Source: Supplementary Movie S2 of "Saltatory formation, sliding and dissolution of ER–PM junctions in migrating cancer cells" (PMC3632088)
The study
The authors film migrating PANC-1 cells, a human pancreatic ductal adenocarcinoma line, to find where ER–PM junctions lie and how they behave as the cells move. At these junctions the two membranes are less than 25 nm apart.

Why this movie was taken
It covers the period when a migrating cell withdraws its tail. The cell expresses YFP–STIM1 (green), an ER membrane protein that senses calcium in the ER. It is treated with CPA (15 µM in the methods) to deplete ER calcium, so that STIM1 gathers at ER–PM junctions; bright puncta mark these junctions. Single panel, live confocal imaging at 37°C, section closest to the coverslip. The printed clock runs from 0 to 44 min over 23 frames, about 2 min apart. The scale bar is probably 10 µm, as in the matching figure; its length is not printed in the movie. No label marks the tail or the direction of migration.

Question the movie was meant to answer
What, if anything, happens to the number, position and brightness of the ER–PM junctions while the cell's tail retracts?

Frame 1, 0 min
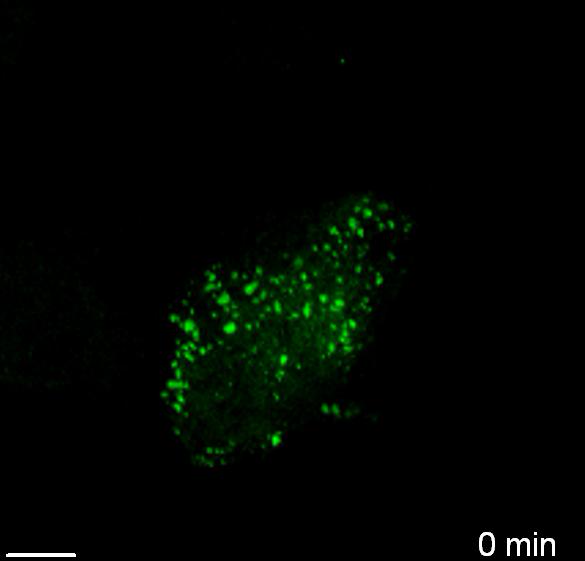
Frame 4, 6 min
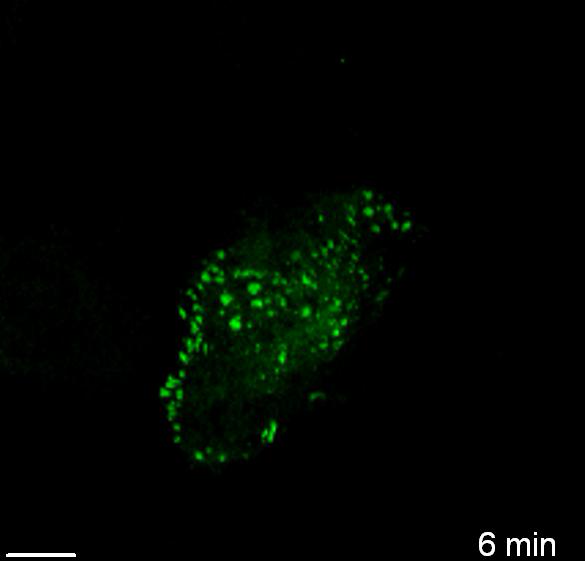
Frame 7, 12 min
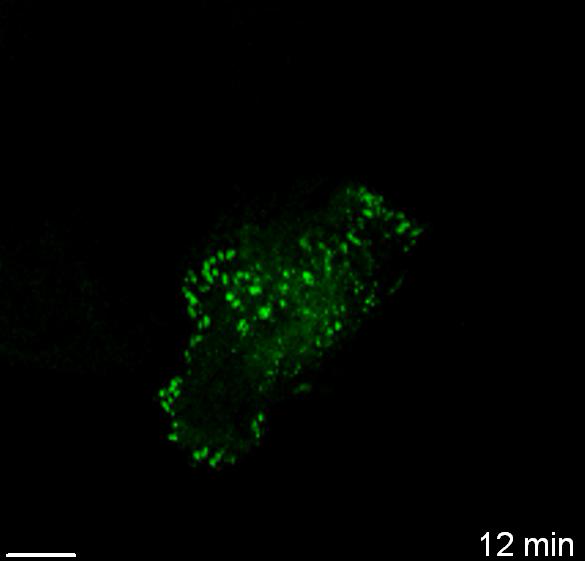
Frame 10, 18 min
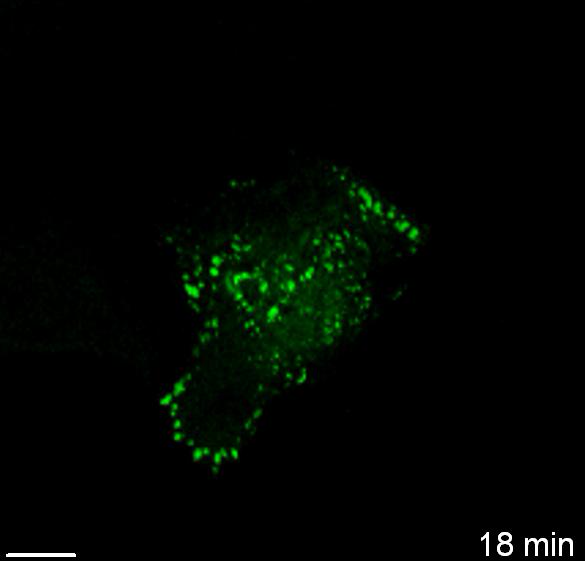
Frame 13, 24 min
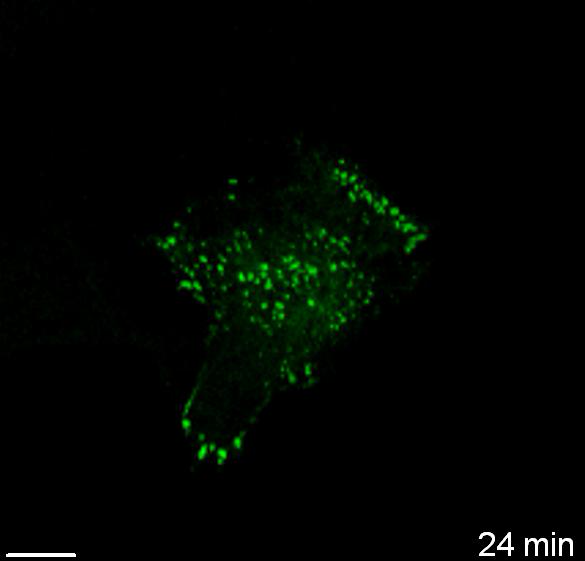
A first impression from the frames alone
Tail-tip junctions grow brighter and fewer before the tail lets go. Seen: the tip rim starts with many faint STIM1 puncta and ends with about five large bright ones. Their summed signal rises roughly fourfold by 18 min while the tip barely moves, and stays high to 26 min. The body does not brighten in parallel. Known: STIM1 is trapped where ER lies close to PIP2-rich, Orai-containing membrane, and calpain and myosin activity at the rear depend on calcium. Inference: junctions may enlarge at load-bearing sites and feed calcium entry that helps disassemble adhesions. Build-up before loss is not what simple progressive dissolution would give.

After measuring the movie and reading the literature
New cell edges gather membrane junctions, tail included
In one filmed cancer cell the spots at the tail tip do brighten for about 20 minutes before the tail lets go, but the tip is a recently pushed-out edge, and 62 of 88 newly made edges of this same cell gained spot signal whether or not they were later withdrawn.

What could not be tested comes first: there is no adhesion, calcium or membrane marker and no second cell. Movie S2 is a rotated excerpt of S1 (frames 1-20 match S1 frames 128-147 at r 0.97-0.98), so everything below concerns one cell.

The tail tip does brighten before release. Its raw signal doubles by 18 min and stays high to 24 min, and the five brightest spots go from 76 to 181 grey levels. "Fourfold" depends on the background cut-off, which can give 2x to 16x. Spot number does not clearly fall, and the tail as a whole loses signal. In favour of the first reader, the tip is the strongest gainer within S2: per unit rim area, spot signal rises 5.4x at the tip, 1.8x at the front and 1.1x at the left corner.

The proposed link to release is not supported. Rewinding S1 shows that the future tail tip was an advancing edge with almost no puncta; they appeared near the end of its advance and grew for the next half hour. S2 opens midway through that filling. I then asked whether new edges in general fill, and whether filling foretells loss. Share of cell signal rose more than 1.3x over about 25 min in 62 of 88 new edges, against 60 of 164 older rim patches (medians 1.79 and 1.03). Edges later withdrawn filled no more than those kept: 26 of 39 against 36 of 49, p 0.29. This tail's patch scored 1.88, a typical value. Tips that had been held for a while mostly lost signal before retracting: 21 of 30 fell and only this one, barely qualifying as held, rose more than 1.3x.

Against my reading: 8 of the 88 new edges lost signal; stalling, which I first thought important, makes no difference (27 of 37 against 35 of 51); the events overlap in time within one cell; and a new edge thickening into the confocal section could mimic filling. Late in the movie, narrowing of the tail may also draw rim spots together (inference).

The paper describes junction formation at the front and sliding and dissolution at the tail; Figure 1B starts near 16 min, after most of the rise. Nearest known is PMC11236710, where contacts keep increasing at a former front as cells reverse; contacts near adhesions before disassembly are also published. What is left as new is a STIM1 time course at one tail and a within-cell count showing that filling does not depend on fate. The observation is real but ordinary.

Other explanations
1. Retraction-specific build-up that helps release (first reader's inference): about 6%. For: time order; strongest gain per area in S2; PMC7159923 and PMC10917420 place contacts at adhesions before disassembly. Against: edges later lost gain no more than kept ones (26/39 v 36/49); 21 of 30 held tips lose share first. The needed tests (adhesion label, calcium reporter, Orai block, other cells) cannot be run here.
2. Rim junctions drawn together as the tail narrows (width at y=420 134 to 81 px; flank and tip signals -0.87): about 11% as main cause, a possible contributor late. Against: tip filling starts before narrowing in S1, and spots stay separate. Individual spots were not tracked.
3. Edge thickness, focus or display: about 5%. A new edge may thicken or settle into the section. Against: interior haze falls as spots rise. No membrane marker, so not excluded, and it could also affect the 88-edge test.
4. Late CPA effect: low; puncta are bright in earlier S1 frames and interior spots stay level.

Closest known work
Nearest: PMC11236710 (opened, passages). ER-PM contacts in migrating RPE-1 cells are stationary on the substrate, larger ones live longer, and density keeps increasing at the former front as the cell reverses. Same: a former front gathers contacts and becomes a rear. Different: MAPPER, no store depletion, whole-cell reversal. Left as new: only the STIM1 time course at one PANC-1 tail, and the count that edges fill alike whether later lost or kept.
PMC10917420 (opened, passages): the first MAPPER focus near an adhesion preferentially arrives within 10 min before disassembly; single adhesions, not tails.
PMC7159923 (opened, passages): STIM1/Orai1 near trailing-edge adhesions and calcium-driven disassembly; no build-up time course seen.
PMC3632088 (source, opened): formation at the front, sliding and dissolution at the tail.
PMC4785603 (opened, keyword passages): same group; nothing matching found.
PMC8745645: search result only.

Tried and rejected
My first version said other rims brighten as much as the tip: wrong once rim area is controlled, withdrawn. The idea that stalling drives filling: not supported (27/37 v 35/51), withdrawn. S2-to-S1 matching at the bar scale failed; a check gave invalid correlations above 1, discarded; rotation was seen by eye and confirmed. First retraction screen caught neighbouring cells. Second, on whole lost regions, gave median 0.77 v 0.97 in controls but missed the known tip rise (0.88), not relied on. In the tip-only screen this event has early occupancy 0.74 against a 0.70 cut-off, so it barely counts as 'held', and late S1 frames are dim. A check counts failed at frame 12 (mask broke).

